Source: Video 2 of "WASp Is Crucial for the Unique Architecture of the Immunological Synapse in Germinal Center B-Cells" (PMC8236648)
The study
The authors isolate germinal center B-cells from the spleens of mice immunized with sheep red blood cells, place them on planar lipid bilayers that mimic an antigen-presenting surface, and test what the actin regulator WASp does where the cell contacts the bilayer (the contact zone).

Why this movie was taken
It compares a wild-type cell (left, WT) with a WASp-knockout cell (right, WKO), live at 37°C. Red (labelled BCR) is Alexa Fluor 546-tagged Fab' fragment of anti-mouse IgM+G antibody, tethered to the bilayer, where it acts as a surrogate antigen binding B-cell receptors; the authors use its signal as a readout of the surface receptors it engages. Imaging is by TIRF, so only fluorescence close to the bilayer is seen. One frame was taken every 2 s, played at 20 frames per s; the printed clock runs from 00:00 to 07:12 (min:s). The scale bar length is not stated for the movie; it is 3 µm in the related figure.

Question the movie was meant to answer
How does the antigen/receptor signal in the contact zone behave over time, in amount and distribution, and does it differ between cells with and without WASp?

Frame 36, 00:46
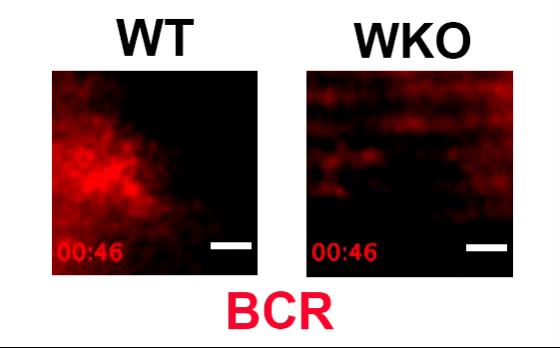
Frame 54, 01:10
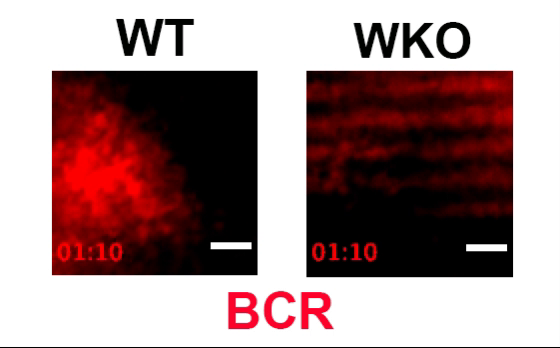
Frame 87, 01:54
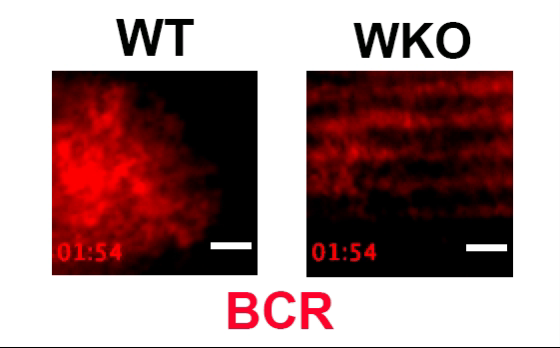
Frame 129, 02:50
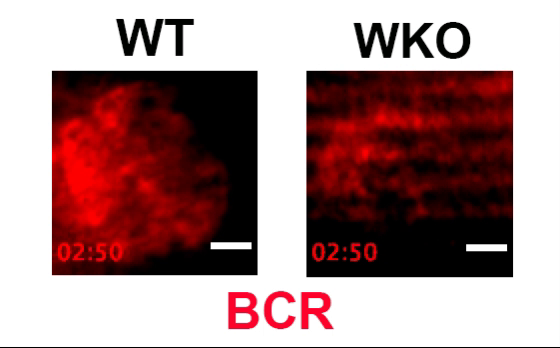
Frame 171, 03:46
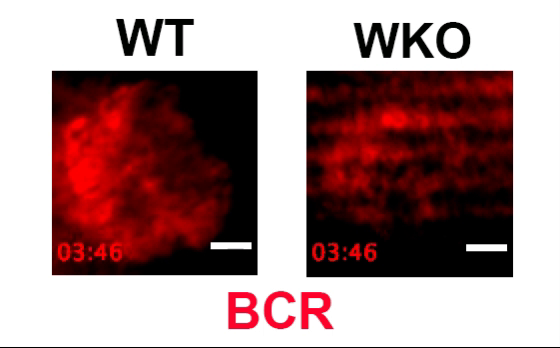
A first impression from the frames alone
The receptor foci formed at touchdown appear to stay anchored on the bilayer, with unequal lifetimes. Frames: two foci mark first contact at 00:16-00:24, a compact spot and a short oblique streak. A spot and streak with the same spacing and orientation can be followed through 01:10, 01:50, 02:40 and 03:40. The streak fades into the background around 04:18-04:42, while the spot remains at 07:12, dimmer and displaced only about as much as the loop in the band and the cell edge, so probably by sample drift. The earlier notes follow this focus but do not link it to the landing site. Established: in naive B-cells, microclusters usually move inward and merge. Inference: the first engaged receptors may be pinned, by a cytoskeletal anchor, strong multivalent binding or a bilayer irregularity, and neighbouring founding sites may turn over differently.

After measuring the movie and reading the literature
Receptor clusters stay where the cell first landed
In the one normal B cell filmed landing on an artificial antigen membrane, the pattern of receptors formed at first touch was still at the same place seven minutes later once stage drift was removed, as the source paper's statement that such clusters barely move would predict.

What cannot be tested comes first. Nothing here measures whether bilayer Fab' can move or exchange, and landing foci can be followed in 1 of 1 wild-type cell only. The cause of anchoring is therefore open.

What is seen: as this germinal centre B cell touches down, antigen-bound receptors gather at a short streak and a small spot beside it (00:12-00:20). No distinct peak is there in frames 1-3, although the dim pre-contact pattern has a weak 0.40 resemblance to the later one. The paper's IRM and Lifeact movies show the same cell, with close contact and actin at the same two sites; they are extra channels, not repeats.

The foci seem to slide right. Two background specks in IRM slide with them, about 27-31 px against 30 px for the spot. Aligning by the specks alone restores the founding pattern in the final 40 s: correlation 0.76, against 0.46 for the 99th percentile of shifted positions and 0.26 without correction. Between frames 30 and 90, saturation and faint specks leave up to about 0.4 um of mismatch. Apart from that gap the link from landing to the late spot is good.

Unequal lifetimes are partly supported. The spot keeps its local contrast while the cell dims; the streak loses contrast after about 04:10 and is then no more prominent than 7-11% of random sites. Yet its region keeps the founding shape (0.90), so it fades but is not shown to end.

The foci are not special. The whole receptor lattice is nearly fixed (0.54 interior, 0.72 centre, from 02:06 to the end), and the one knockout cell's lattice moves with its background, though its earliest pattern is not recovered (0.20). Actin is not enriched at the old spot. I first read the actin pattern as lost within 30 s, but those frames are saturated. In later frames actin is partly stable (0.65 at about 27 s, 0.40 to the end from frame 240), only less so than receptors (0.91, 0.77). An actin anchor is thus disfavoured, not excluded.

The source paper states that most Fab'-BCR clusters 'barely moved' and were trackable for minutes, and plots it (Fig. 3G,H). Fig. 6 and S4-S5 add no receptor tracking. In A20 B cells clusters move inward unless Arp2/3 is blocked. What remains new is small: the landing foci themselves obey the reported rule, drift removed, in one cell.

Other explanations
1. Tracker hopping or chance alignment: about 7%. For: saturation and mismatch at frames 30-90. Against: null-tested pattern match.
2. Immobile Fab' aggregate present before landing: about 8%. Against: no peak at frames 1-3; IRM and Lifeact show contact exactly there. For: pre-contact pattern correlates 0.40 with the founding pattern, nominally above the null (p=0.005), though at the edge of the search range (6,-2). A dim pinning defect is not excluded.
3. Actin-based anchor: about 30%. For: actin at both founding sites at landing; late actin lattice partly stable (0.40-0.60); paper's ~70% of WT cells with stable central foci. Against: actin not enriched at the old spot, limited to about 2 px registration.
4. Unequal lifetimes of the two foci: about 25%. For: streak peak becomes indistinct after frame 195. Against: region shape persists (0.90). Bleaching, focus change and antigen loss cannot be separated.
5. Slow inward flow: about 10%. For: outer -1.5 px; against: within scatter.

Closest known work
Nearest: PMC8236648 (source, opened): same immobility and multi-minute tracking of microclusters. Left as new: only that the two landing foci are among them, with drift removed, in one cell.
PMC6591008 (passages opened): control A20 B-cell clusters move inward and merge; with Arp2/3 inhibited, clusters and actin are relatively immobile. Here they are immobile in a WT germinal centre B cell.
PMC6917489 (passages opened): most actin foci last under 5 s and transiently coincide with antigen clusters. Similar mismatch of actin and antigen; mainly naive B cells on membrane sheets, no landing-site tracking.
PMC12936205 and PMC10036606: search abstracts only, not opened. Nowosad 2016 and Kwak 2018 not readable here (one id not in the collection, one id wrong).

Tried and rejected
Rejected after checking: 'actin is repeatedly remodelled / loses its pattern in 30 s' (early frames saturated; late actin 0.40-0.70); 'streak detected to the end as a peak' (7-11% of random sites as high). Also: free tracking of the streak (merged with neighbour); IRM specks C and D (hopped); block drift correlation before about frame 60 (r about 0.2); first WKO correlation (search range too short); spot-frame correlation 0.90 (superseded by the independent speck frame); bleaching-corrected lifetimes and frames 13-22 actin ratio (not possible).

